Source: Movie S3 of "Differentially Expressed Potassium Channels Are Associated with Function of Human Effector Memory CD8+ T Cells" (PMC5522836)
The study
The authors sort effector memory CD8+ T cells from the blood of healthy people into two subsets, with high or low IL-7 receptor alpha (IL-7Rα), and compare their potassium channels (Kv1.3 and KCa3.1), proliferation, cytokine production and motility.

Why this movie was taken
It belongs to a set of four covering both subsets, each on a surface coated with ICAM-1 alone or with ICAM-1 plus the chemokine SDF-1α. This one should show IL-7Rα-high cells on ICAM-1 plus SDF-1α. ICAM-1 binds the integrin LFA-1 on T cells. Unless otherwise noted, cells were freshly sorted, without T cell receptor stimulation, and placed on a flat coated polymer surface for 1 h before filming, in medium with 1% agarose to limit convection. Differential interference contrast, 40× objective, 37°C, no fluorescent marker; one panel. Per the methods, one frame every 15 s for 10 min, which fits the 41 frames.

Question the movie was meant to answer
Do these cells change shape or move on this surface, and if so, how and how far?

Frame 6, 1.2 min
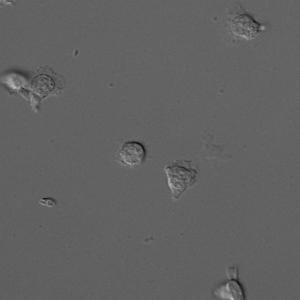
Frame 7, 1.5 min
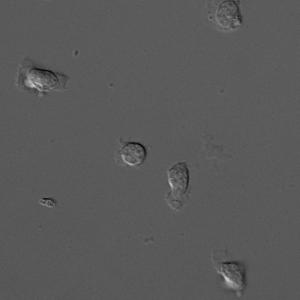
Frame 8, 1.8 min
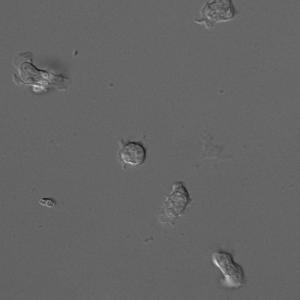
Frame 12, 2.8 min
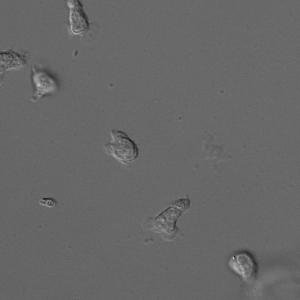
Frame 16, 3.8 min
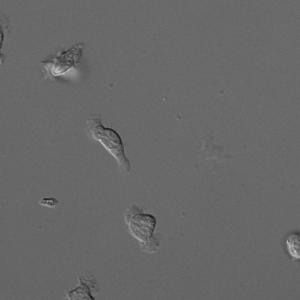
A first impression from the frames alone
A raised T cell appears to be carried across the back of a neighbour twice, in the same direction. Frames: at 1.2 min the pair's leader is blurred and raised on one side of its spread follower. From 1.5 to 2.2 min a bright, blurred bulge moves along the follower, and at 2.5 min a raised cell on a small foot emerges on the opposite side. From 3.5 to 4.5 min a blurred cell, probably the same one, meets the newcomer on one side, overlaps it and emerges on the other, then re-adheres by 4.8 min. If the first crossing is real, the cell left behind at 2.5 min is the former leader and the edge cell is the former follower, an exchange the notes did not resolve. Inference: one T cell may cling to another's upper surface and be carried rearward by membrane or cortical flow, or be swept over it by fluid while tethered. Two similar passages suggest a repeatable mode of transfer, but overlap hides identity.

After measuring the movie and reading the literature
T cells occasionally lift while passing a neighbour
In one companion film a human T cell clearly passes over a neighbour, held by its tail, and lands on the other side; two similar episodes in the film examined are real lifts, but whether one cell truly crossed the other there cannot be settled.

Two limits come first. In Movie S3 the test that would prove a crossing, separate dyes filmed fast in 3D, does not exist, and the nearest substitute went the other way: in 2 of 2 episodes the positions before and after are joined by shorter paths if one cell settles while the other lifts, each keeping its side.

What is seen is still real. Twice a T cell far out of focus touches a flat neighbour, and a raised cell is then found on the far side. The blur signal in the main frames is 32-51 grey levels, against 20-24 for a lone attached cell. Frame 16 favours a true crossing in the second episode, as the sharp cell keeps the newcomer's tail while the blurred one already lies beyond. I put at least one crossing at 60% and both at 30%.

'Carried' is not shown. The sharp cell's own leftward crawl gives 53-60% of the relative movement. Floaters also drift right in this movie, so flow may contribute, although a raised round cell nearby stayed in place.

Movie S2 gives the only clear case. A cell with a knobbed tail climbs onto a neighbour that shifts about 9 px, stays defocused for 3.5 min, touches down on the left, frees its tail and crawls off. Debris drifted right and up meanwhile, the cell left. Active crawling is the likely cause, but flow at the cell, tail adhesion and molecules are untested.

Across the four movies I counted 18 encounters by eye: 1 clear over-passage, 2 possible, 3 lifts without proved crossing and 12 without any. One Movie S4 cell slid past its neighbour entirely in focus. Cells also lift alone, so contact need not be the trigger. With one clear event, in low-IL-7R cells on ICAM-1 alone, no comparison of subsets or chemokine is possible.

The paper's motility figure plots mean velocity only; text, Methods and the three supplements gave nothing on cell contacts. The nearest paper opened already says that T cell uropods capture other leukocytes on flat surfaces; another films T cells moving while tethered by their tails. What remains is one filmed passage and landing. My searches covered open-access titles and abstracts only, so absence is weak evidence.

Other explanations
1. Role swap without crossing in S3. For: shorter links in 2 of 2; a right-hand lamella in frames 7-9 vanishes as the blurred body appears in frame 10. Against: frame 16. About 50% for episode 1, 35-40% for episode 2.
2. Fluid sweeps a tethered cell. For: floaters in S3 go right, the sense of both episodes: x 215 to 295 in frames 11-13, 18 to 159 in frames 37-41. Against: a rounded raised cell stayed within (40-59,52-60) in frames 37-41, and episode 2 moved mainly up. In S2 debris went from (36,247) to (169,81), right and up, while the crossing cell went from (133,207) to (41,223), left and slightly down. Debris height differs and local flow is unmeasured. Main cause about 15%; a bias in S3 about 40%.
3. Carried rearward by the neighbour's membrane or cortical flow. For: the raised body ends behind the sharp cell in 2 of 2. Against: the sharp cell's own crawling already gives over half of that. No surface marker exists, so it is untested. About 10%.
4. The bulge is a lobe of one cell: separate bodies exist before and after in 2 of 2. Under 5%; the small bright knob in frame 10 may be a tail.
5. Poor adhesion, with the neighbour incidental. For: cells also lift alone (S3 frames 35-41; S4 frame 30). Contact is therefore not shown to be the cause; not excluded.

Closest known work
Nearest opened: PMC2276041 (review; passages): on endothelium or other 2D surfaces the T cell uropod may capture other leukocytes and mediate homotypic aggregation. Same: tail-mediated T cell contact on a flat surface. Left as new: one filmed passage over a neighbour followed by landing.
PMC2965768 (opened passages): primary T cells keep uropod contacts with other T cells for over 20 min while moving. Same: motile tail-tethered pairs. Differs: infected-cell model, no vertical passage in passages read.
PMC3428288 (opened passages): activated human T cells crawling on ICAM-1, uropod attachment and release; no over-passage in passages read.
PMC6527389 (opened passages): single T cells under imposed flow.
PMC6143661 (not opened; abstract): LFA-1/ICAM-1 CD8 clustering.

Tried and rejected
Focus maps through overlap: find the raised body, but do not settle identity; blur area falls to zero in frame 8. Endpoint linking: came out against crossing in 2 of 2, though it ignores optical state and route. Dark particle displaced in frame 13 as a label of the newcomer: not traceable afterwards. S4 granule as natural label: visible in frames 33 and 38, but the cell passes beside its neighbour, not clearly over it. S4 top episode, frames 16-24: starts partly outside the frame. S4 lower-right pair, checked as another over-passage: slides alongside in focus, so a counterexample. S1 blur count: dominated by bright unspread cells. Floater finder: false peaks in frames 9, 10, 14, 36. My first statement that the S2 cell kept its 'original direction' is narrowed: left and slightly down before and during, left and slightly up after.

